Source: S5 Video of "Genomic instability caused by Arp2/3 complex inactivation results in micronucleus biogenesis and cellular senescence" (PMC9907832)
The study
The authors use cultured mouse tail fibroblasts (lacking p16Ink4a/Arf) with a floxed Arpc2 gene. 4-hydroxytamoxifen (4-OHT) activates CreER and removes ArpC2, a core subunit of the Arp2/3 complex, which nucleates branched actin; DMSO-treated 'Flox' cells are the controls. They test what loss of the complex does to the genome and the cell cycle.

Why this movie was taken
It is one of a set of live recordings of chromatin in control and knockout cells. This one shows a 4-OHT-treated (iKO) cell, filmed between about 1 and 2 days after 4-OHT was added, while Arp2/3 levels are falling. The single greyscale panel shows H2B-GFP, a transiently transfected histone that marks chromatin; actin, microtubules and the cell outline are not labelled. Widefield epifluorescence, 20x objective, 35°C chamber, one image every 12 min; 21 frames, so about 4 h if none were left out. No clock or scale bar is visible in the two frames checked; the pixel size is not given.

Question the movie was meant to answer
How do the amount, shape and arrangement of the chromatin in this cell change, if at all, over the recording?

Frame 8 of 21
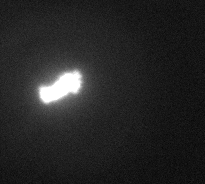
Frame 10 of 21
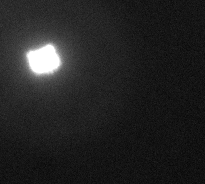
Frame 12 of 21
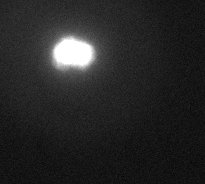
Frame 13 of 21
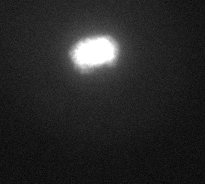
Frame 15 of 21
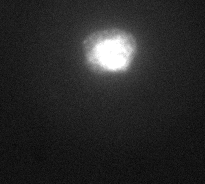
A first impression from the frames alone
The bar-to-square change may be an anaphase that started and then collapsed, and not a prolonged checkpoint delay. Seen: in one 12 min step the bar becomes shorter along its length and thicker across it, giving a nearly square, saturated block. The next frames show a broader oval, a notch between two bulges (frame 12), and then a dim rim (from about 13-14). Established: in anaphase the sister sets lie side by side, so the mass thickens, and each set often shortens along the former plate. Inference: both dimensions changed as expected for two sets that parted only slightly. Loosening then began about 36-48 min after the block appeared, which is a plausible delay between anaphase onset and telophase. On this reading, cyclin B and securin were degraded and the fault lies in spindle elongation, sister resolution or cytokinesis. The notes leaned toward a checkpoint hold until frame 15, but the timing does not require it. Saturation hides any gap.

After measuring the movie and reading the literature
Chromosome bar becomes a block, never visibly splits
In one cell losing the Arp2/3 complex, the chromosome bar abruptly shortens and thickens into a block and then loosens into a single nucleus, and the published images give no sign that the two chromosome sets had begun to part, although a small or hidden separation was not ruled out.

What would decide this was not imaged: sister centromeres, spindle, cyclin B or securin. The shape change itself is real. Between frames 9 and 10 of this one cell the bar lost 23% of its length and gained 21% in width, with projected area down only 4-8%. The broad oval of frame 11 is partly defocus. The frame-12 notch is at most 2 px deep and vanishes at a higher grey level.

Was it an anaphase that began and collapsed? The movie cannot show a gap because the block is clipped; a rough model suggests that two sets would stay merged until about 18-20 px apart, and two sets 8 px apart fit the observed area ratio. That result goes against excluding the idea. Fig 5B, with far less clipping, is the better evidence. At 84 min the block is one continuous four-cornered mass, brightest left of centre with a fainter band on the right; at 108 min there is one central maximum. No dark split is visible by eye. I did not measure a profile, and a split along the optical axis could be hidden.

The other movies help only in part. Both other premature exits, S6 and S7, show one abrupt area drop (21%, 26%) from rosettes or rings, so compaction before loosening does not need a long bar dividing in two. But the drop in S5 is much smaller, S6 then becomes two-lobed, S7 afterwards has a bar-like core, and the jumps of the mass do not line up across cells. I therefore do not claim one shared sequence. In all three completed divisions opened, the frame after the plate has sets 48-58 px apart.

Timing does not separate the readings. The footprint doubles after 72-84 min in the three failed cells, against 24 and 36 min in two completed divisions. Early loosening overlaps at 24 min, and partly separated chromosomes are known to delay exit.

The most economical reading, about 60%, is clustering of an unsegregated mass as the cell leaves mitosis. Clustering at exit is known; its operation here is inference. Abortive anaphase stays at about 20%. It remains possible that any checkpoint hold ended before frame 15, but nothing tests it.

The authors already print this cell and state that such cells failed to enter anaphase; they count premature exits in nearly 30% of knockout and 10% of control entries. Only the undescribed block and its timing are left, from three illustrative cells and no control premature exit. An Arp2/3-specific claim is not justified. Unclipped stacks with spindle and centromere labels would settle it.

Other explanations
(a) Abortive anaphase with slight sister separation, about 20%. For: shortening goes the anaphase way, though less (-23%; sets in S1-S3 are 28-41% shorter than their plates); the two-set model at 8-12 px gives a similar clipped block (blur and flux assumed, sizes up to about 35% too large); S6's cleft. Against: no split in Fig 5B; no twin nuclei later; the notch divides the mass left/right and not along the former plate, unless the spindle turned. (b) Turning so that plate or split lies along the optical axis, about 12%. For: large displacement and loss of focus at 10-11. Against: simple tilt of a round disc keeps the long axis, which fell 23%; an irregular plate could do it. (c) Checkpoint arrest continuing to about frame 14-15 with a disorganised plate, about 8%: shape alone cannot exclude it. (d) Saturation or defocus making the block: rejected for frame 10 (same shape in Fig 5B), accepted in part for frame 11. Timing: footprint reaches 1.3x after 36, 24 and 48 min in S5, S6, S7 (ignoring defocused frame 11), against 12, 24 or less, and 12 min in S1, S2, S3; it doubles at 84, 72 and 84 min against 24 (S1) and 36 min (S3), S2 ending first. At 24 min the groups overlap (S6, S2), only S3 matches in genotype, and one large nucleus is compared with two small ones. It does not discriminate: incompletely separated chromosomes also delay exit (PMC6706241).

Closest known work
Nearest: PMC9907832 (source, opened in passages plus Fig 5): same cell, already shown and classed as premature exit without anaphase; what is left over is the undescribed shape change and its timing. PMC8786303 (review, opened in passages): chromosomes cluster at mitotic exit, also when exit is forced with flavopiridol; same kind of clustering, but with markers and no Arp2/3 loss. PMC6706241 (opened in passages): incompletely separated anaphase chromosomes delay exit, in Drosophila and human cells with markers; would fit slow loosening if anaphase had begun. PMC6520610 (opened in passages): Arp2/3 inhibition impairs spindle formation and congression; no such block in what was read. PMC7098889 (search opening only): slippage and checkpoint weakening.

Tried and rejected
Central gap in the movie: unreadable, clipped. Forward model: a gap stays hidden until centres are about 18-20 px apart, so its absence in the movie is no evidence; the model overestimates clipped areas and lacked a single-block comparison. Summed brightness as chromatin amount: rejected (clipping, focus). Notch as a cleft between two sets: rejected on depth and direction. Frames 16-17 as two overlapping nuclei: no second outline by 18-21. A jump of the mass as a marker of exit: dropped. It coincides with the step in S5 and S7 but comes two steps later in S6 (20.3 px), S5 also moved 17.8 px at frames 4-5, and control S1 moved 22 px on entering mitosis. My first version called the three cells' contraction 'the same' and stereotyped; the counts do not support that. An other4 folder in the sandbox was left unused to respect the movie limit.

